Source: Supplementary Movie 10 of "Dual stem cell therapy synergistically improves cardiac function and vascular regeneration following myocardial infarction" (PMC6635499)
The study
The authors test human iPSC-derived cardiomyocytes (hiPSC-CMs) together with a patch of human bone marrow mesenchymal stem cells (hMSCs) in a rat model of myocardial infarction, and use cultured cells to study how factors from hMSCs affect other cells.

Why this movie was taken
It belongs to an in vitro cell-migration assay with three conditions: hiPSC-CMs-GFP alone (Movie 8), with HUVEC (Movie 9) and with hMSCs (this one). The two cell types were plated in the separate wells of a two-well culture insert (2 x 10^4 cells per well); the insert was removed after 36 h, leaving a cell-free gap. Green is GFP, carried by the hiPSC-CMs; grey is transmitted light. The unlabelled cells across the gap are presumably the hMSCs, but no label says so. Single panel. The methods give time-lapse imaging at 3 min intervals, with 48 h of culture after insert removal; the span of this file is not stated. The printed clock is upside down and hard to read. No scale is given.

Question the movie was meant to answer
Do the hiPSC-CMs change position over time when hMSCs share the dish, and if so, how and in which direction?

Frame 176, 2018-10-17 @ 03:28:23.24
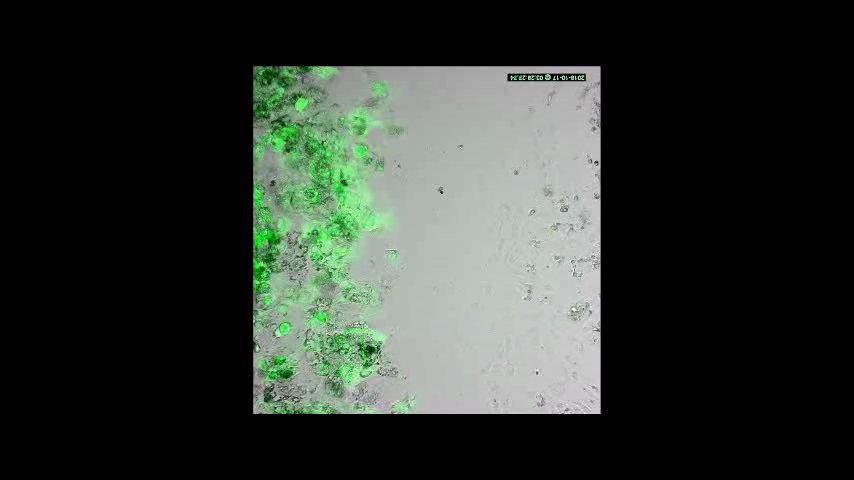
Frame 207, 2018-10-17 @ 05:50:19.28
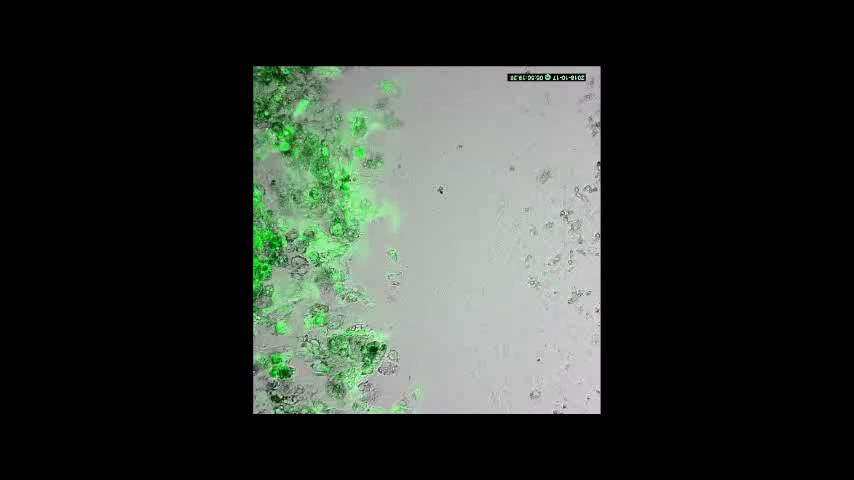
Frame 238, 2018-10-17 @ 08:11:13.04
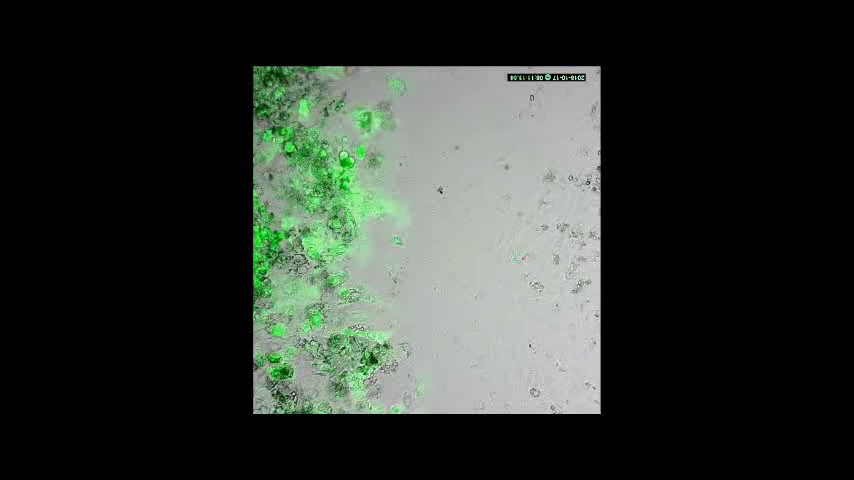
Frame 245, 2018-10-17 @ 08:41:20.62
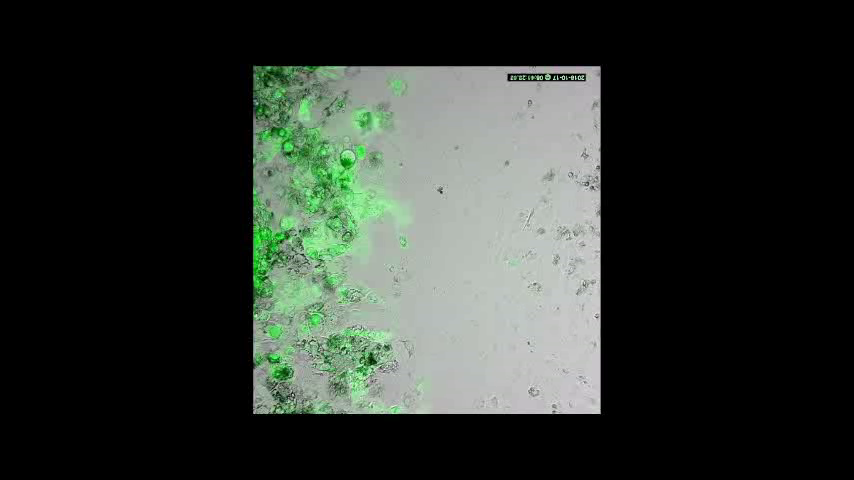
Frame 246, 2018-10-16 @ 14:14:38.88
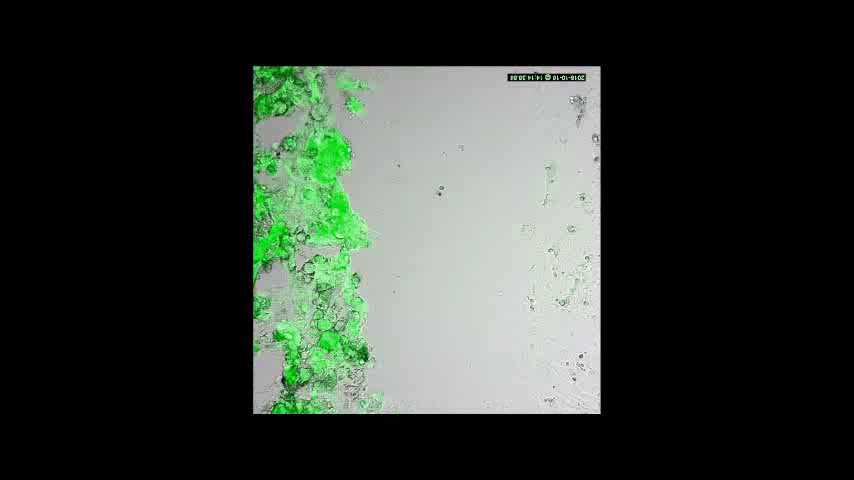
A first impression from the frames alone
Swelling cell keeps GFP on one side of a smooth sphere, suggesting an internal barrier or giant vacuole. The frames show a compact GFP-bright cell with pale bulges become one smooth sphere, with GFP dense in one part and faint in a large cap, and this split is still there half an hour later. Freely diffusing GFP normally fills a connected bleb within seconds. A lasting faint compartment therefore suggests, by inference, a fluid-filled vacuole, a sealed bleb, or cytoplasm gelled or bound on one side. My notes called it membrane lifting off the cortex, but that alone does not explain why GFP stays out. Oncotic death, giant vacuole formation or a faint neighbouring cell pressed against it are rivals.

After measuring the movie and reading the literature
Blistering heart cell; GFP barrier not shown
Late in the movie one green heart cell forms clear blisters that merge into a half-dark, half-clear ball, but the sharp split is in the transmitted-light image, and the movie cannot show whether GFP is kept out of the clear half.

What cannot be tested comes first: there is no GFP-only stack, no membrane dye and no death dye for this movie, so the contents of the clear half, and why it forms, are open.

What is seen is one cell. Near the end of this gap assay, one GFP-labelled cardiomyocyte at the upper front comes into view as a compact dark body with a clear bulge (frame 225). A second bulge is present by frame 238, and about 5 minutes later the outline is one smooth sphere, dark below and clear above, until the movie stops 25-30 minutes later.

The claim that GFP is dense on one side and faint on the other is not secure. The crisp border is in the transmitted-light plane; the green signal has no such edge, and colour is coded about as coarsely as the sphere is wide. The clear cap is bright, so its green is near the display ceiling, and the green layer below adds haze to the dark half.

Some measurements point the other way. Green excess is lower in the cap in 5 of 5 frames. If light and GFP are simply added, as Movies 8 and 9 suggest at moderate levels, a uniformly filled sphere should have a brighter cap than is seen; the blending that imitates the data best fails in those movies. A simulated cap at about a quarter of the dense level is also near the data. The GFP-only panel of Supplementary Fig. 15, apparently the same cell, is dimmer at the cap position, at about six pixels across. So some deficit may be real, through dilution or a barrier; its size is unknown.

The simplest reading is that membrane blisters, mostly fluid, swell and merge beside a contracted cell body, probably in a dying cell. Death is inferred: another cell in this movie blebs and rounds up again while keeping its GFP. Blebbing cells, at least two, also occur in Movie 8 without hMSCs, one with a faintly green ball. The exact merged sphere was seen in 0 of 2 other movies, and Movie 9 gives no clear blebbing cell.

The paper treats the assay as migration only. Fluid blisters with few organelles are described for oncosis in an opened review that also covers cardiomyocytes. I therefore class the shape change as known, and the internal barrier or vacuole as unsupported but not excluded. The original two-channel files would settle it.

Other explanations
1) GFP really lower in the cap (sealed bleb, fluid compartment, dilution, or GFP held in condensed cytoplasm): about 30% for some real deficit, about 7% for a true barrier. For: cap E lower in 5 of 5 frames; additive blending of uniform GFP overshoots; in the GFP-only '72 hours' panel a green blob lies over the dark body and is dimmer where the cap would be. Against: that panel has about 6 pixels across the sphere, a bright green layer lies below, the match to the frame is by eye; near-ceiling green and haze in the movie.
2) Giant internal vacuole: about 8%. For: smooth final sphere. Against: clear parts begin as outward bulges.
3) Two cells or an overlapping bubble: about 10%. For: no z-information, and two bulges become one outline between two frames. Against: one shared rim that persists.
4) Floating cell or debris settling into focus: about 7%. For: it becomes sharp abruptly between frames 224 and 225. Against: it stays in place afterwards while changing shape.

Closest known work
PMC11393741 (opened): oncosis review; the membrane forms bubble-like protrusions, 'comprising primarily liquid and rarely containing organelles', and cardiomyocyte oncosis is discussed. Same: clear bubble beside a dense body. Differs: no hiPSC-CM migration assay and no GFP distribution. What is left as new: only the unproven lasting GFP asymmetry in one cell.
PMC10657445 (opened; abstract): NINJ1 activated by swelling in regulated necrosis; my search words found no bleb passage, so only related.
PMC3513597 (abstract only): oncosis as Na+ influx, swelling and blebbing.
PMC6733836 (abstract only): irreversible blebs in silver-treated U251 cells; different cell and trigger.
PMC6635499 (source, opened): does not report it.

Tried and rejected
Reading G directly as GFP: rejected, as G includes transmitted light and is higher in the pale cap (228-236) than in the dense part (145-165). Ring fit of the radius: unstable (6.5-7.5 px at frames 239-245), so no growth rate is given. Simulations: no blend fits every number; max blending rejected (cap E 7-20); no GFP in the cap gives cap E 1-22, below what is seen, but haze over the cap was not simulated, so exclusion is not ruled out by this. A cap at 27% of the dense level with addition gives E 41-73, also near the data, so a real deficit is not excluded. Blend test in Movies 8 and 9: additive at moderate levels, saturating at high; pure screen rejected for dim and moderate GFP. Check that green in a bleb can be seen: Movie 8 box E 18 to 36, frames 114-122, background 22-25. Frame 246 is out of order (clock 14:14) and was excluded.

